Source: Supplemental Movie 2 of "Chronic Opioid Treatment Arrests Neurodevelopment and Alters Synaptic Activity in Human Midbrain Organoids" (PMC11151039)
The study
The authors grow midbrain organoids from human induced pluripotent stem cells (FA-11 line) and test how acute fentanyl, chronic fentanyl and fentanyl withdrawal affect their cells, using gene expression, dopamine measurements and calcium imaging.

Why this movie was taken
It compares calcium activity in live day 180 organoids, loaded with the calcium dye Fluo-4 AM (brighter when calcium rises) and filmed by fluorescence microscopy at room temperature. Left panel, labelled Day 180_UT: untreated. Right panel, labelled Day 180_FTY: fentanyl. The text cites this movie for chronic treatment (74 nM in the chronic protocol); the label itself does not say acute or chronic. Intensity is shown in false colour, apparently dark blue low to yellow high; no colour key. The printed clock runs from 00:00 to 09:58 min, about 4 s per movie frame if evenly spaced (the methods state imaging every 2 s). No scale bar.

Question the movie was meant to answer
Does calcium signalling in cells of the organoid differ between untreated and fentanyl-treated organoids, and if so, how?

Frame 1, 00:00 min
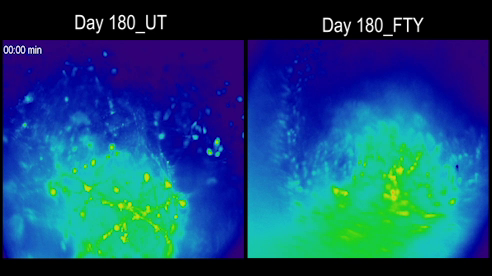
Each organoid is a six-month-old piece of human midbrain-like tissue, in which neurons, expected to include dopaminergic and inhibitory types, grow among glia and remaining progenitors. At rest these cells hold cytosolic calcium near 100 nM. Firing opens voltage-gated calcium channels, transmitters add entry through receptors or release from the ER, and pumps then restore the baseline. Fluo-4 reports these changes: neuronal transients typically last seconds, while astrocyte rises are often slower.

Fentanyl activates µ-opioid receptors, whose Gi/o proteins lower cAMP, open GIRK potassium channels and restrain calcium channels. This silences cells acutely, but quieting inhibitory neurons can disinhibit their targets, and chronic exposure can provoke compensatory excitability. The direction of change is therefore not obvious in advance.

At the start, the untreated organoid has discrete, bright round somata, some linked by beaded strands that are probably neurites or chains of cells, with dimmer cells scattered at its margin. The fentanyl organoid has a central cluster of bright cells within a hazier mass, flanked by small, densely packed cells. One frame cannot separate active cells from steadily bright ones, and tissue thickness and dye loading also set brightness, so the test is how each cell changes over time.

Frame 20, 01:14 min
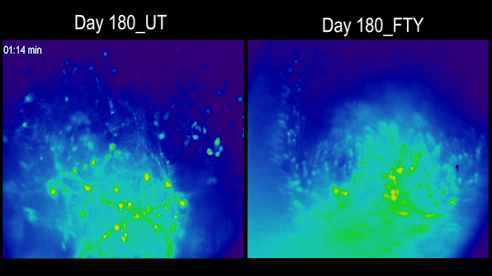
Single cells in the untreated organoid are producing spontaneous calcium transients, at different times and with different durations. A spindle-shaped cell above the bright core flares at 00:18, one frame after the outer part of its process. A star-shaped cell in the core follows: one process lights first at 00:38, and its soma is brightest near 00:46. A cell at the lower left margin rises by 00:38, peaks near 00:42 and is still partly elevated at 01:14, which suits slow ER release, as in astrocytes. At the core's left edge a round soma flares at 01:02 and the signal then moves out along its arching process; the soma is near its earlier level by 01:14.

Calcium that takes seconds to travel between process and soma suggests a self-renewing wave of store release. An action potential would fill the cell almost at once. Such waves are typical of glia, where calcium often starts in a process and moves to the soma (PMC10278990), although a neuronal origin is not excluded.

The fentanyl organoid shows no comparable transient: its central cluster stays bright without pulsing, so that brightness alone is not evidence of activity. Diffuse signal falls gradually in both organoids, which is more likely dye bleaching than a shared calcium drop. One minute is too short to call the fentanyl tissue silenced.

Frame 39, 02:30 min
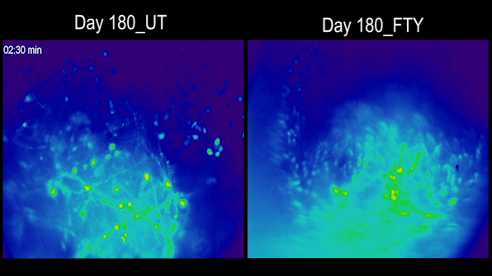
A cell at the untreated organoid's upper left margin is sending calcium along its thin process in slow waves. The far stretch of the process lights at 01:46 and the near stretch at 01:50, as the far stretch fades; the same inward-to-soma order repeats at 02:26 and 02:30. The soma changes little, so these waves stay local. Taking about 4 s to pass from one stretch to the next, they move far too slowly for an action potential, which would open voltage-gated channels along the whole neurite within milliseconds. Calcium-induced or IP3-driven release from ER in the process is more likely, and a glial cell or progenitor fits at least as well as a neuron. The small body next to the core-edge soma also brightens briefly at 02:06.

The lower left cell that rose earlier has meanwhile returned to baseline, confirming a reversible rise rather than dye leakage or cell death.

The fentanyl organoid still shows no clear transient, its bright cells holding steady. Haze continues to fade in both organoids, so the sharper outlines of somata in the fentanyl tissue and of neurites in the untreated core need not mean new activity.

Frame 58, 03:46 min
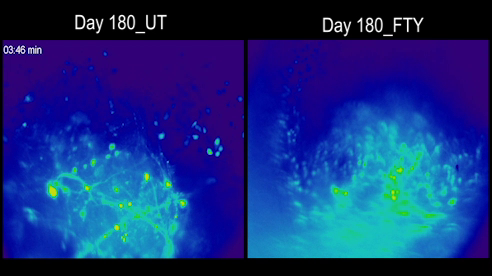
Individual cells in the untreated organoid continue to signal at their own times, and several are now repeating. The spindle-shaped cell just above the bright core flares for the second time at 02:42 with the near part of its process; the outer part lights faintly at 02:46 as the soma dims. A loose cell beyond the upper right margin rises at 03:02, its third rise after 00:38 and 01:42, so it is cycling roughly once a minute. Repeats like these fit store release, refilling and release again, though slow pacemaking could also produce them.

The lower left margin cell begins to rise near 03:26, peaks about 03:38 and is still elevated at 03:46. The soma at the core's left edge flares from 03:42, about 2.7 minutes after its first flare, and calcium moves out along its arching process toward the star-shaped cell, reaching the outer part at 03:46. The margin cell has led both times, so coupling is possible, but two pairings could be chance. A soma on the beaded strand low in the core rises in the same frame as the core-edge soma, as it did weakly at 01:02, so some cells may not be fully independent.

The fentanyl organoid's bright cells still show no clear transient, only gradual fading. This fits reduced activity, although its haze could hide weak events.

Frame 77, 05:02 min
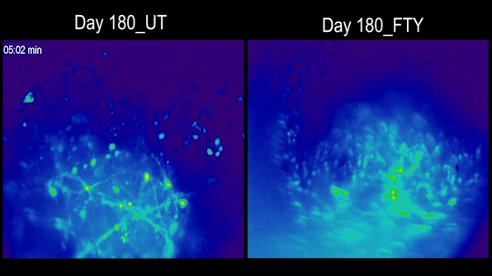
The untreated organoid's cells recover at two speeds and keep repeating. The soma at the core's left edge and its arching process fall from their flare within 12 s, by 03:58, as pumps return calcium to the ER and out of the cell. The lower left margin cell declines over about half a minute, which suits slower release and reuptake, probably in a glial cell.

As that cell fades, a patch just inward of it spikes at 04:26, drops back, and then stays raised with several smaller peaks from about 04:42 through 05:02. A glial signal passed by ATP or gap junctions is possible, but the delay is long for a typical astrocyte wave, so independent activity is equally plausible. The core-edge soma does not flare with it. The spindle-shaped cell above the core flares again at 04:30, its third time, and the outer process lights faintly a frame later.

The upper left cell whose process carried waves earlier now fires through its whole body. Calcium appears first in its outward process at about 04:54, enters the soma at 04:58 and fills it at 05:02 together with a second process. A wave that earlier stopped short of the soma can therefore invade the whole cell.

The fentanyl organoid again shows no clear transient, only fading, so the contrast has now held for five minutes.

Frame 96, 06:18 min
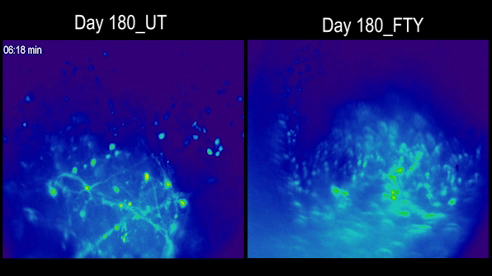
The untreated organoid's cells keep signalling, mostly at different times, and an earlier active cell returns. The star-shaped cell in the core, last active near 00:46, flares again: one process lights at 05:30, the soma by 05:34 to 05:38, and further radiating processes by 05:42, with recovery by about 05:54. Both of its flares began in the same process, so that process is probably its trigger zone. A wave taking seconds to cross one cell suits ER release in a stellate glial cell better than a neuronal burst, though a neuron is not excluded. Beyond the upper right margin, one loose cell stays raised from 05:42 to about 05:58, and the roughly once-a-minute cell beside it rises at 05:54. The upper left cell had already recovered by about 05:10, so its flare was reversible.

The lower left margin cell rises from about 05:54 and peaks near 06:10, when the core-edge soma also flares, about 2.4 minutes after its last flare. Its calcium then runs out along the arching process, whose outer part is still bright at 06:18. This third pairing strengthens the case for coupling, but the two cells now peak together, and the variable lag leaves independent slow rhythms possible.

The fentanyl organoid's cells still show no clear transient, consistent with reduced spontaneous signalling.

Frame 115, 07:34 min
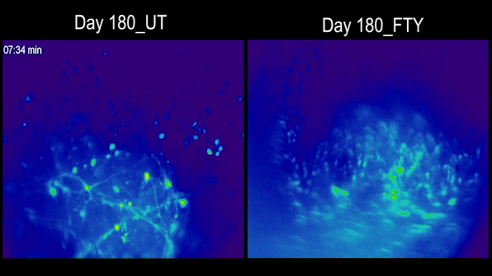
The untreated organoid's cells are still signalling separately, mostly in brief events. At 07:22 the spindle-shaped cell above the core lights up through its soma and tapering, outward-pointing process and is dark again by 07:34. It is in the same place and has the same shape as at 00:18, 02:42 and 04:30, so it is a repeat signaller with gaps of about two to three minutes. The loose cell beyond the upper right margin rises at 06:54, still keeping near its one-minute rhythm. Regular cycles at two different periods suggest that each cell's own refilling or pacemaking sets its timing.

The arching process has dimmed by 06:30, and the lower left margin cell fades more slowly. At 07:30 a small round body beside the core-edge soma flares for about one frame. It is separate from that soma, which stays quiet, and it has brightened alone before, as at 02:06 and 03:22, so this event does not test the proposed coupling with the margin cell. The soma on the beaded strand low in the core rises in the same frame and stays raised at 07:34. This is the third time it has risen together with a cell at the core's left edge, which hints at a shared input but could still be chance.

The fentanyl organoid's cells show no clear transient, so the contrast persists past seven minutes.

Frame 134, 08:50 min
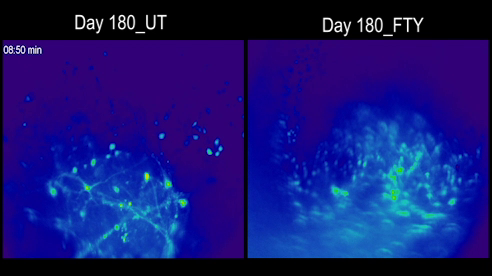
The core-edge soma in the untreated organoid has sent another calcium wave along its process. The soma flares at 08:18 to 08:22 with the near part of the arch, and the outer part toward the star-shaped cell is brightest at 08:26; the arch is dim again by 08:38. The last flare was about 2.2 minutes earlier. Its gaps have shortened from 2.7 to 2.4 to 2.2 minutes, as in a fairly regular cycle of release and refilling. At roughly two cell-body widths per 4 s, the front would move at only about 5 µm/s if the bodies are near 10 µm wide. That is far slower than electrical spread and suits ER release.

The lower left margin cell makes only a faint, slow rise, from about 08:14 to a peak near 08:42, after the soma has already flared. This fourth pairing is too weak to strengthen the case that the margin cell drives the soma.

The patch just inward of the margin cell brightens by 08:50, as it did near 04:26. A repeat fits slow glial signalling between neighbours, but does not show what carries it. The strand soma that flared at 07:30 falls in steps, with a second small rise at 07:54, and recovers by about 08:06, so its rise was a true transient.

The fentanyl organoid's cells still hold steady, with no clear transient.

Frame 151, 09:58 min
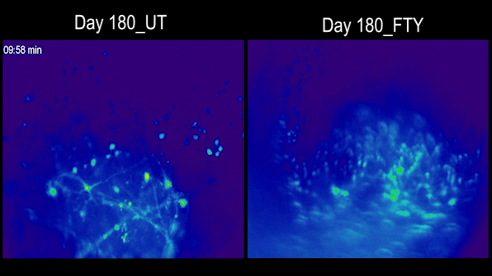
The untreated organoid's cells are still signalling mostly one by one as the recording ends. At 09:34 the spindle-shaped cell above the core flares for the fifth time, now with a short process pointing toward the core; it was dim at 09:26 and is nearly dark by 09:46. At 09:38 a small body just beyond it lights briefly, and calcium passing outward from the spindle cell is possible. The loose cell beyond the upper right margin peaks at 09:26, its ninth rise, with gaps of about 50 to 85 s. Such persistence means these cells keep refilling their stores or regaining excitability for ten minutes.

The patch inward of the lower left margin cell stays raised until about 09:14 and is back near baseline by 09:26, while the margin cell declines more slowly, as in slow glial ER release and reuptake. The small body beside the core-edge soma brightens at 09:18, and the soma itself brightens slightly at 09:58 without a new margin-cell rise, leaving their coupling unproven.

The fentanyl organoid's cells show no clear transient across ten minutes. This fits suppressed spontaneous signalling, perhaps through µ-receptor–Gi/o inhibition or chronic adaptation, and gives no sign of rebound excitability. One organoid each, with haze and unequal tissue geometry, cannot establish the mechanism or exclude hidden weak events.

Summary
Cells of the untreated midbrain organoid signalled spontaneously and mostly independently for ten minutes, with about 50 to 60 distinct local rises. Several cells repeated. A spindle-shaped cell above the core flared at 00:18, 02:42, 04:30, 07:22 and 09:34; the core-edge soma at 01:02, 03:46, 06:10 and 08:22; a star-shaped cell near 00:46 and 05:38; and a loose cell beyond the upper right margin nine times, about every 50 to 85 s. In cells with visible processes, calcium travelled: from a process into the soma in the star-shaped and upper left cells, and out along the arch from the core-edge soma, over about 4 to 8 s. That is too slow for electrical spread and suits regenerative ER release, probably in glia or progenitors, although cell type is unlabelled. Slower rises lasting tens of seconds occurred in a lower left margin cell (peaks near 00:42, 03:38, 06:10 and faintly 08:42) and in a neighbouring patch (mainly from 04:26 and 08:50). Recovery and repetition show that these cells still controlled their calcium. No network-wide synchrony appeared.

The fentanyl organoid's cells showed no clear transient; its bright cluster faded smoothly. Diffuse signal fell in both organoids, more likely through bleaching than a shared calcium decline.

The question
Yes for these two recordings: the untreated organoid's cells produce repeated, reversible, mostly asynchronous transients, whereas the fentanyl organoid's cells show none. The best evidence is the untreated frames at 02:42, 03:46, 04:30, 05:02, 05:38, 06:10, 08:22 and 09:34, set against steady fentanyl cells at the same times. An event a quarter as strong as the untreated fast flares would still have stood out in the fentanyl tissue, but fainter or slow ones could be lost in haze. Reduced spontaneous activity after fentanyl is the simplest reading, and nothing suggests rebound excitability. What is reduced may be largely glial store signalling: Fluo-4 AM tends to favour glia in brain slices (PMC11727817), and neuronal firing may be poorly seen here at about 4 s per frame. The movie cannot show whether µ-receptor–Gi/o inhibition, chronic adaptation or altered cell composition is responsible. With one organoid each, unequal geometry and no stimulus to test responsiveness, it cannot establish a general drug effect. The untreated recording is also the "Before" panel of the paper's companion movie, so the two movies do not supply independent controls. That movie's "After" panel still shows transients, but fewer, about 11 against 57 by the same count.

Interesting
1. The margin cell began to rise shortly before the core-edge flares at 01:02, 03:46 and 06:10, but its fourth rise was faint and peaked after the soma. The strand soma's main rises, at 01:02, 03:42 and 07:30, each began in the same frame as an event at the core's left edge. Signalling between cells is possible; confidence is low. Longer recordings with shuffled-time statistics, cell-type reporters, and purinergic or gap-junction blockers would test it.

2. Slow waves suggest that fentanyl may silence glial as well as neuronal signalling. In mouse accumbens slices, µ-receptor activation acts on astrocytes themselves (PMC6628279), so the drug could reach them directly, or indirectly by removing neuronal input. Confidence is low. Tetrodotoxin, ER-store depletion, and GFAP- or synapsin-driven calcium reporters would separate the sources.

3. Untreated cells extend a branched network of processes, while the fentanyl organoid shows mainly packed somata. Fentanyl may reduce neurite or glial process growth, leaving fewer routes for signalling. Confidence is low, because focal depth and region differ. MAP2, GFAP and synaptic staining in cleared, matched organoids would test it.

4. The fentanyl organoid's brightest cells stay bright without pulsing. They may be quiet healthy cells with heavy dye loading, or stressed cells with raised resting calcium. Confidence is low, since untreated tissue also has steadily bright somata. Ratiometric calcium imaging, a viability dye, and KCl or glutamate challenge would separate these; naloxone could test for continuing receptor inhibition.

